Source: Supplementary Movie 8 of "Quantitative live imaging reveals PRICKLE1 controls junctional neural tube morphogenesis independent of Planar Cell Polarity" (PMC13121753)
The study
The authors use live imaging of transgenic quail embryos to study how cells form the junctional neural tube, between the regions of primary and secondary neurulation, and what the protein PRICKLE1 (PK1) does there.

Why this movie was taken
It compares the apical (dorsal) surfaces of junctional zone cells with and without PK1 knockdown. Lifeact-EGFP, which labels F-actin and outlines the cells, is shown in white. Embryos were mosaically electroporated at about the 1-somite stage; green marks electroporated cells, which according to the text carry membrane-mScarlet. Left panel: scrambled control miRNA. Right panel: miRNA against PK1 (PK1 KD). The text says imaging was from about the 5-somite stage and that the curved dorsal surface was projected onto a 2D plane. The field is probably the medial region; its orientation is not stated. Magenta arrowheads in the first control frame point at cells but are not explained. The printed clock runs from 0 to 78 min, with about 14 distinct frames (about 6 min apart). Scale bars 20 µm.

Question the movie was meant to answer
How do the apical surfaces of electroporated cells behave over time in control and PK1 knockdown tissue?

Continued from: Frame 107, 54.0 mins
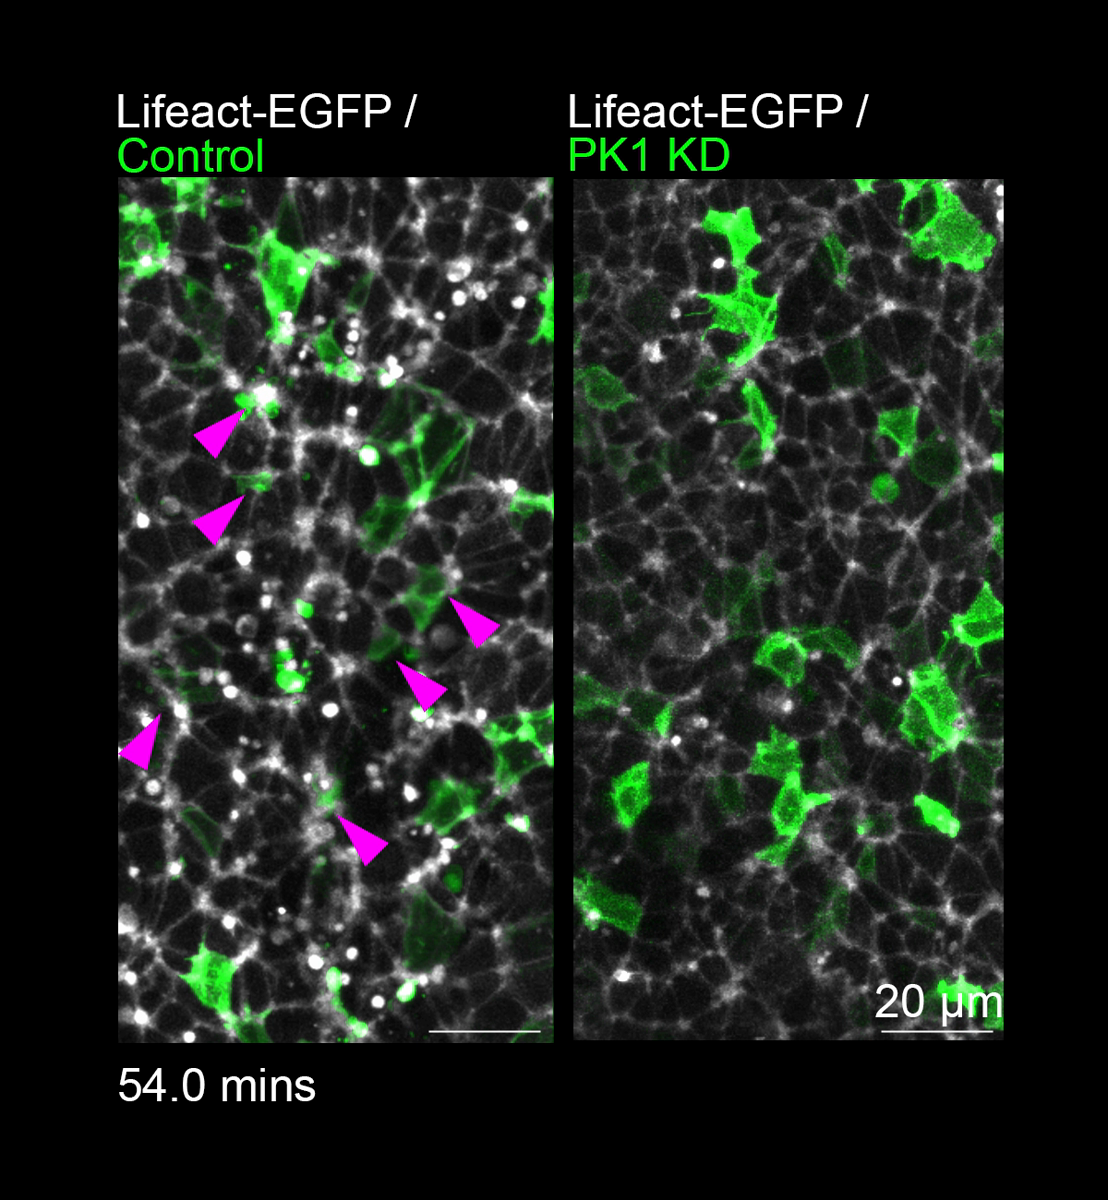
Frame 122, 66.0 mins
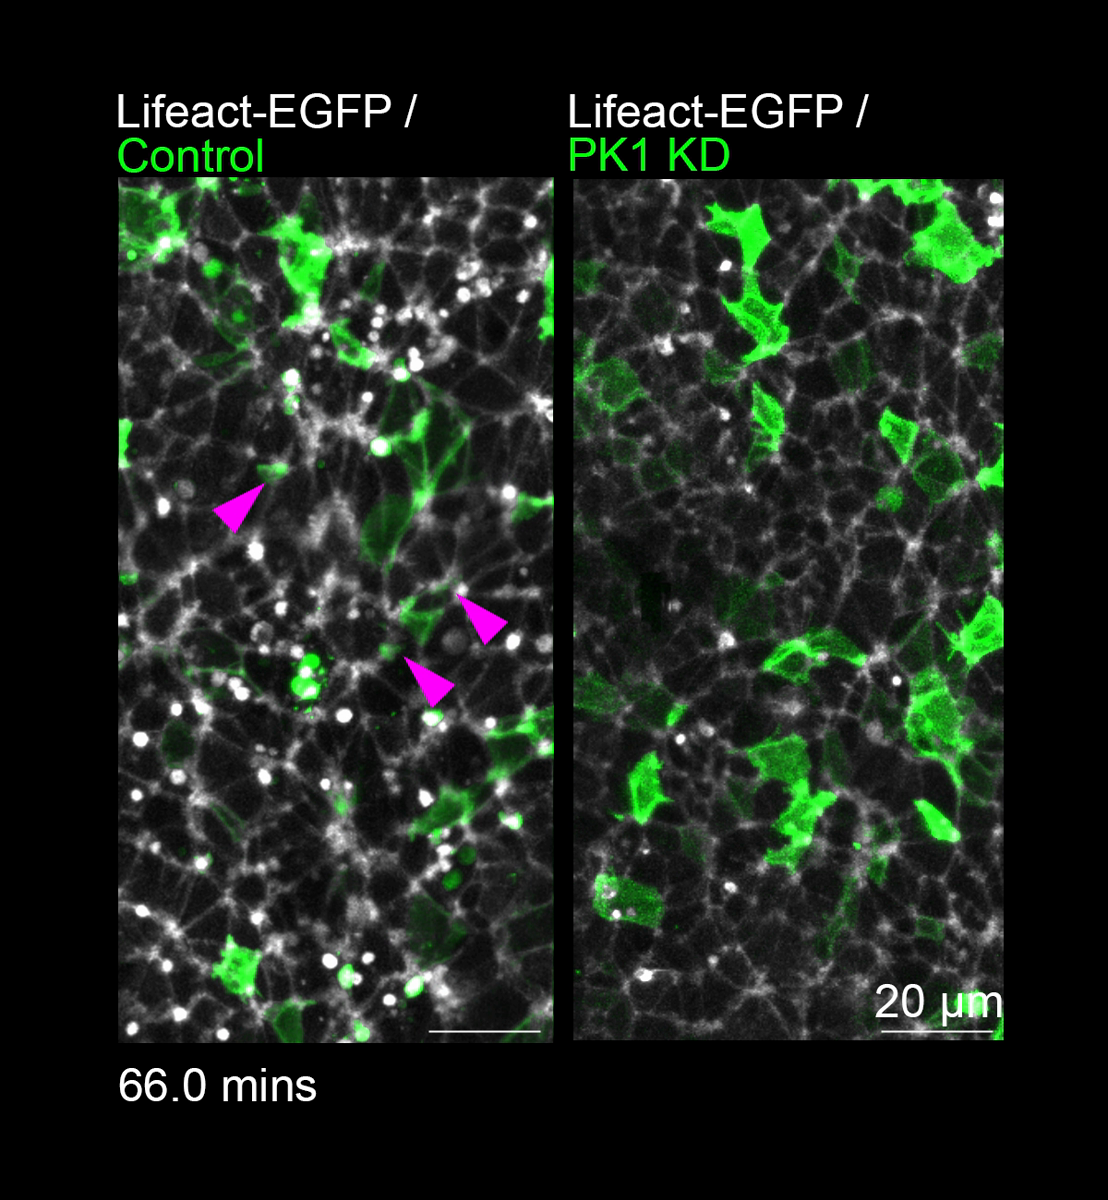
Control cells are finishing individual apical closures at different rates. The cell that collapsed beside the seam is reduced within 6 minutes to a short string of F-actin-rich and membrane-labelled bodies. Its rapid loss fits ingression with shed membrane, but death is not excluded. The midline cell leaves only a faint patch, about a quarter of its first area, and the remaining wedge shrinks to a spot. On the opposite flank I can now separate the marked cell from its electroporated neighbour: it narrows to a slit beside an F-actin focus, so it should be scored as shrinking. Neighbours have edges radiating from that focus, probably as they are drawn over the lost surface. The small seam-side sliver barely changes.

The early actin seam has now largely dispersed into a looser network, while cells from its two flanks keep moving toward each other. The band was therefore a passing contractile structure, perhaps a shallow fold, and not a fixed boundary that convergence needs.

PK1-knockdown cells still mostly hold broad apices, and a once-narrow cell widens again, suggesting that their constriction is less reliably sustained. Yet one small cell shrinks to a spot and others narrow. The round labelled body keeps nearly the same size as at the start, so it gives no evidence of constriction.

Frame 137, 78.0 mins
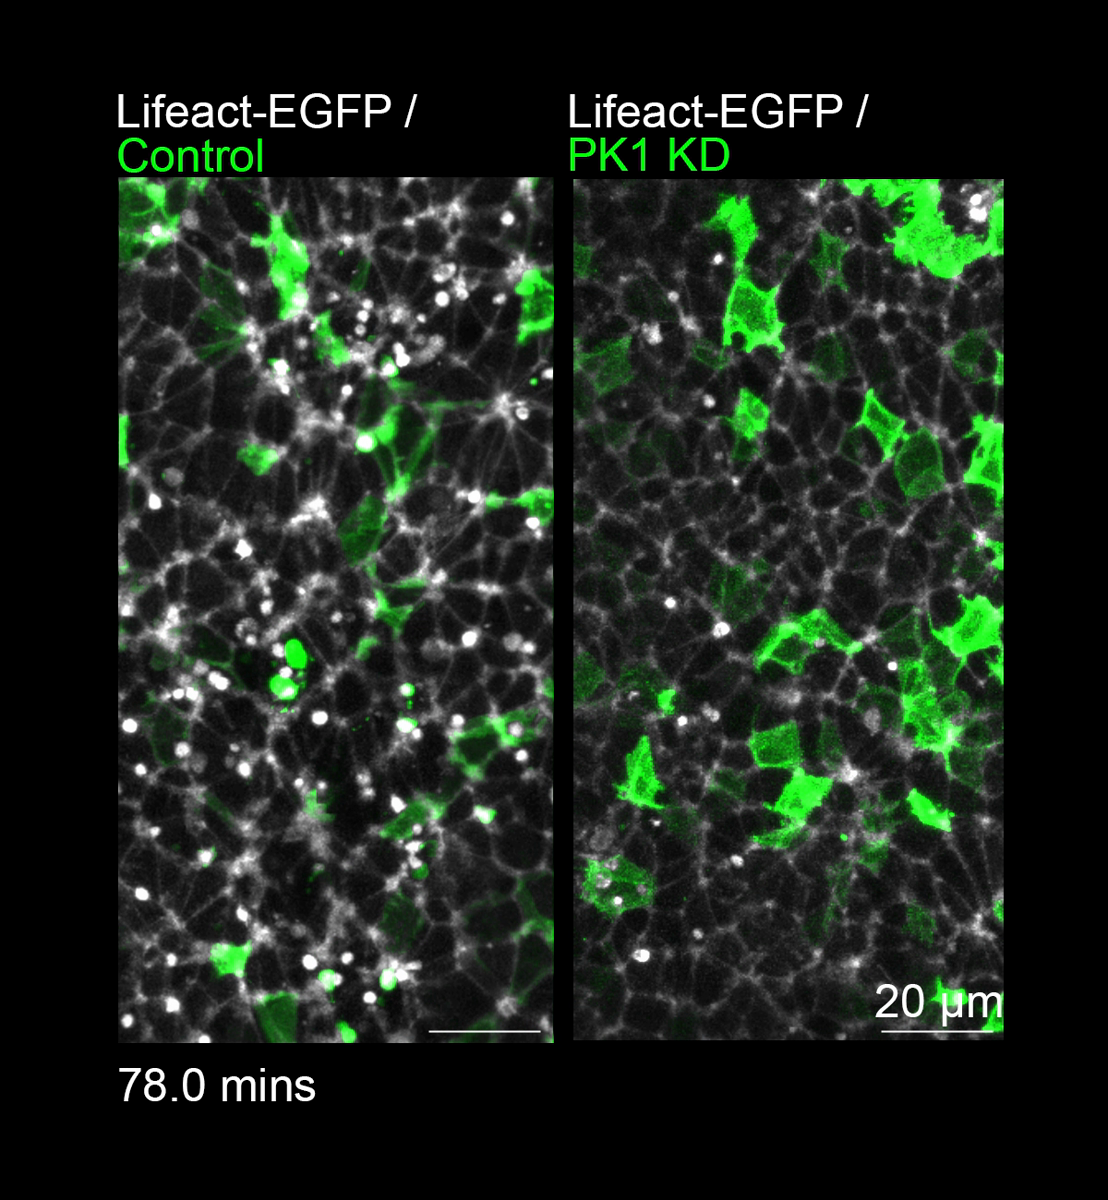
Control apices are ending the movie small but not all closed, and one partly reverses. The small seam-side sliver reopens into a triangle and then a blunter polygon, from about 14 to 24 µm², still only a third of its starting size. Constriction can therefore relax, perhaps when actomyosin tension drops before the junctions are lost. A neighbouring cell's membrane projected into the same place is a less likely alternative. The remaining wedge stays a small spiky patch, and the opposite-flank cell is still a thin strip beside its focus. Unmarked electroporated cells now shrink too: the large triangular cell farther along the flank and a bright cell nearer the field's far end each end at less than half their 42-min areas. All arrowheads are gone although some of these cells remain, so arrowhead loss is not evidence of ingression. Unlabelled cell edges converge on a sharper F-actin focus toward the lateral side, resembling a rosette; another apex may have closed there, or shared junctions may have shortened as the tissue converges.

Most PK1-knockdown cells still hold broad, angular apices; a folded one spreads into a square with drawn-out corners. The compact teardrop and the small spot both persist. Labelled control pairs across the midline have closed by more than a third since 12 min, knockdown pairs by only about a tenth. Overall, PK1 knockdown appears to weaken sustained constriction and midline convergence without abolishing shrinkage, but this comparison of two fields cannot establish frequency or ingression.

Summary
The junctional-zone epithelium has a contractile apical actin network and remodels it one cell at a time while the control sheet converges on its midline. From 0 to 6 min, most electroporated cells in both tissues hold surface area. By 18 min, the first marked control cell has broken into lobes and others are tapering. By 42 min, a marked wedge is almost gone beside an F-actin focus where neighbouring edges meet. At 48 min, a large seam-side cell that had already lost about a third of its area fills with F-actin; it collapses by 54 min and leaves small bodies by 66 min. At 78 min, several marked apices are tiny or lost, some unmarked ones have shrunk, and one sliver has partly reopened. The early actin seam lasts past 30 min and has largely dispersed by 66 min. PK1-knockdown cells reshape throughout, and most keep broad apices, although a few shrink. Actomyosin probably shortens junctions while neighbours cover the lost surface. Earlier chick work suggests that this precedes ingression, but this movie cannot follow cells inward.

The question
The movie answers partly. Many control cells, including most marked ones, progressively lose apical area at different times: the midline cell falls from about 48 to 12 µm², the longer wedge from 85 to 11 µm². Of nine measurable PK1-knockdown cells, seven hold their area within about 15% or enlarge from 12 to 78 min, and two fall to about half. Control pairs across the midline close from 52 to 34 µm and from 33 to 18 µm over the same time; knockdown pairs only from about 57-58 to 51-52 µm. PK1 therefore appears to support sustained apical constriction and convergence rather than junction remodelling in general, in line with the Xenopus neural plate, where losing the planar polarity protein Vangl2 reduces the mix of constricted and expanded apices (PMC10733383). The effect is incomplete: some knockdown cells shrink, and one control cell reopens. The marked control cells may be selected examples, only one field per condition is shown, and neither ingression nor contractility is measured directly.

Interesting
1. Control cell edges converge on F-actin foci at 42 and 78 min, forming rosette-like patterns. Neighbours may be sealing sites where apices closed, or junctions may be shortening as the tissue converges. I am fairly confident of the pattern, less of its cause. Track cells through rosette formation in 3D with ZO-1 and myosin reporters, then laser-cut the converging edges.

2. Control apices shrink gradually (0-42 min), but at least one then collapses within about 12 min with bright F-actin and lobes. The burst could be a last stage of constriction with blebbing, or death. I am confident of the change in pace, unsure of the mechanism. Image deeper with a caspase reporter and a nuclear marker.

3. A control sliver partly reopens between 66 and 78 min, and some knockdown cells narrow then widen. Cells ingressing at the mouse primitive streak constrict in ratchet-like pulses (PMC10171865); PK1 may help hold such a ratchet here. This is speculative, as frames 6 min apart miss pulses and overlapping membranes could mislead. Measure area and myosin pulses in many cells at faster sampling, then rescue with miRNA-resistant PK1.

